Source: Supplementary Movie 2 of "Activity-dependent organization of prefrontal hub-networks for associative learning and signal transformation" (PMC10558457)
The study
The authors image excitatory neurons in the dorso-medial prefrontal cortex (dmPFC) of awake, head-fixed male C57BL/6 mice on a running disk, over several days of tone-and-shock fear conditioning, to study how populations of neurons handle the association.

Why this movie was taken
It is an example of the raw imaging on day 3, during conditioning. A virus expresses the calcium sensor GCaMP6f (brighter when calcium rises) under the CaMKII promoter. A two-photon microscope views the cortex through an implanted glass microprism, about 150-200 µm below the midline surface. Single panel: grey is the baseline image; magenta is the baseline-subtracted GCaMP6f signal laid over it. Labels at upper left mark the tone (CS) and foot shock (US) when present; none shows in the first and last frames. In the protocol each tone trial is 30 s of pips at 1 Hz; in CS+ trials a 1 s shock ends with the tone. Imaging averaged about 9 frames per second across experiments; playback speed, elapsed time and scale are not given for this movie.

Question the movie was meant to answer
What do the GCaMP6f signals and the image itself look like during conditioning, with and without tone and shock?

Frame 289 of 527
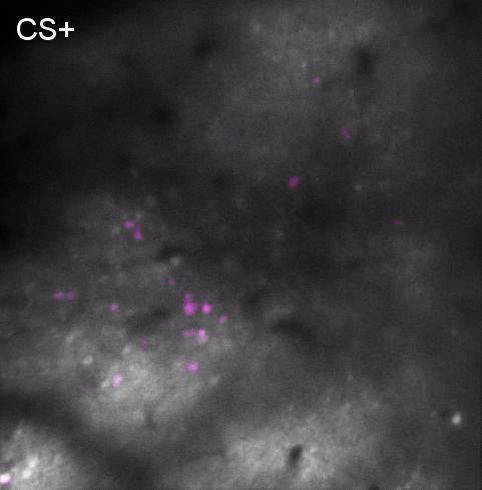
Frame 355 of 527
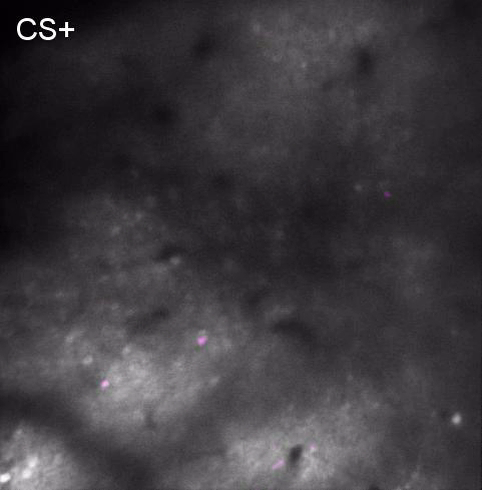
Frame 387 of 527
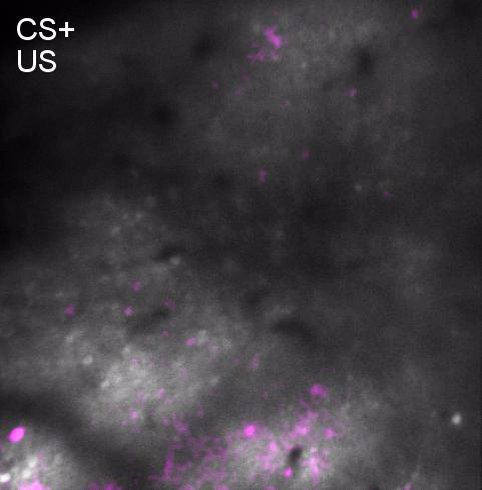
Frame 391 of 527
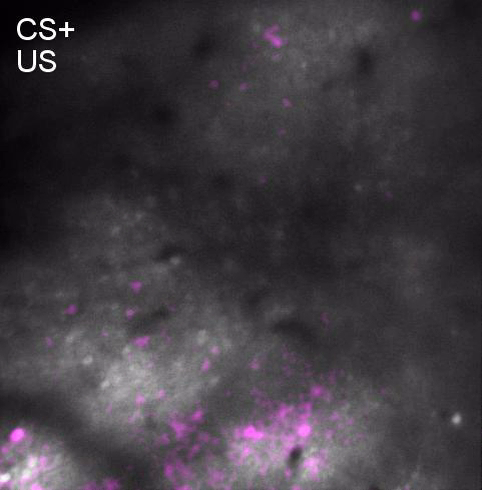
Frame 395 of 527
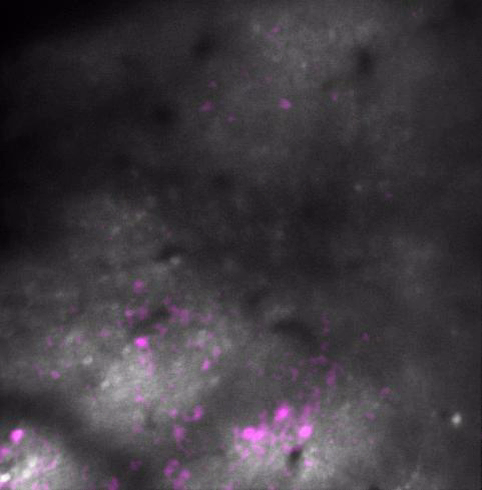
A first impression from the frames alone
The second post-shock wave appears to re-recruit cells from the mid-tone burst. By eye, the paired somata that lead the mid-tone cluster (286-289, one still active at 301, both at 316) sit where the pair of the second post-shock wave appears (406-407, fading at 415). The site of the strongest post-shock soma (395-407) also carries weaker signal at 271, 286 and 301. The far-margin neuron that outshines every cell at 415 matches a bright soma at 301, still faint at 316. The notes treat these as separate events. I do not see the pair or the strongest-soma site active in the sampled pre-tone frames. One pair member probably returns in the unprompted volley (511-513). If the matches hold, the wave reactivates a group already engaged during the tone, as expected if the shock tags or replays tone-period activity. A fixed local ensemble that fires under any drive is the simpler alternative. One trial, dense packing and sampled frames make chance overlap possible.

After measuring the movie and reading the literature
Four tone-period cells fire again after shock
In one fear-conditioning trial, four prefrontal neurons that were nearly silent before the tone fired midway through it and again shortly after the foot shock, but most tone-period cells did not return, the same post-shock wave overlaps a later unprompted burst about as much, and the cause is untested.

The tests that would show replay or tagging (other tones, unshocked trials, locomotion) cannot be run on this clip, and the one control available, a later unprompted volley, came out against a tone-specific link. What remains is a small observation in one trial.

It is a sound one. The background is a fixed image without shift. All 4 named cells, the pair, the strongest post-shock soma and the far-margin soma, return within about 1.6 pixels of their mid-tone positions. Three have no pre-tone signal above threshold and the fourth has 6 weak frames of 193. Each fires during frames 269-330 and again during 390-446; the shock label is at 386-393.

In the bright region, 7 of 12 second-wave cells were also active mid-tone, where 3.6 are expected (p=0.029). Mid-tone and post-shock windows give the highest correlations between distant windows, surviving a maximum-statistic test (p=0.005 or 0.0175).

The evidence against a wider claim is substantial. Twenty-one of 28 mid-tone cells do not return. The whole shock response shares 8 cells with the mid-tone burst against 7.5 expected. Without the four cells the excess disappears, 3 against 2.2. Three alternative segmentations give p between 0.05 and 0.09, and significance depends on threshold. The second wave also shares 6 of 12 cells with the unprompted volley at 500-520, against 2.6 expected (p=0.019, also threshold-dependent), and its spatial map matches the volley as well as it matches the mid-tone burst. My earlier emphasis on mid-tone specificity was too strong.

The cause is untested. Mid-tone activity begins about 11 s into the tone without pip-locking. Re-use of a local sub-network, or a recurring running or arousal state, is the plainest explanation. Running follows shock in the paper's example but fades before the second wave would start, so running alone fits imperfectly. The day-4 clip of the same field shows no co-activity, but only 2 of the 4 cells are detectable there.

The source paper partly contains this. Its averages show tone-activated cells peaking again at shock onset on day 3, along with other cells (Supp Figs 5b and 9c), and late tone-responsive cells later enrich in the CR ensemble. It defines shock-responsive cells over 1.5 s, whereas 3 of the 4 cells here start 2-3 s after the label. Recurring cortical ensembles (PMC8376248) and mixed tone/outcome cells in ACC (PMC6199524) are known. What is left as new is a single-trial, cell-level case of 4 neurons.

The deciding test is whether, across the authors' seven CS+ and seven CS- trials with locomotion, the 2-4 s post-shock pattern matches its own trial's tone pattern better than other trials or running bouts.

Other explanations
1. Shock tags or replays tone-period cells: about 10%. For: 7 of 12 second-wave cells were active mid-tone (p=0.029); four nearly silent before. Against: 21 of 28 mid-tone cells absent; whole shock response shows no excess (8 vs 7.5); similar overlap with the volley; no excess without the four; one trial, no control tone.
2. Fixed ensemble firing under any drive: about 10%. For: 6 of 12 second-wave cells return unprompted. Against: silent through pre-tone bursts; 0 co-active frames on day 4, where only 2 of 4 are detectable.
3. Chance overlap selected by eye: about 17%. For: alternative ROI sets p 0.05-0.09, threshold-dependent, driven by the four. Against: max-statistic p 0.005-0.0175.
4. Adjacent cells or display artefact: about 3%. Against: centroids within about 1.6 px, no drift.

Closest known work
Nearest: PMC10558457 (source, opened). Same: CS+-activated cells peak again at the shock on average (Supp Figs 5b, 9c), CS/US cells linked later. Left as new: cell-by-cell recurrence of 4 named cells in one trial, in a later window.
PMC8376248 (opened in passages): recurring spontaneous and evoked ensembles in visual cortex; same phenomenon, no shock.
PMC6199524 (opened in passages): most rat ACC neurons respond to mixtures of tones and outcomes; ensemble patterns outlast events; electrophysiology.
PMC10875141 (opened in passages): proposes reactivation of tone memory after shock in CA1; bulk calcium and ripples, no ensembles.
PMC11224261 (opened in passages): prelimbic encoding cells reactivated at retrieval, days later.
PMC13686620 (opened in passages): prelimbic ensembles at retrieval.
PMC11666460 (abstract opening only): offline co-reactivation after an aversive event; other time scale.

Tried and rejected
Drift (none); neighbouring cells; pip-locking (no 1 Hz peak); whole shock response as the match (8 vs 7.5); group-wide recruitment (no ROI excess without the four; pixel maps keep r 0.15-0.17, p 0.028-0.065); mid-tone as the only match (withdrawn: the volley overlaps 6 of 12); preserved order (post hoc, ties); day-4 absence as strong evidence (only 2 of 4 cells detectable).

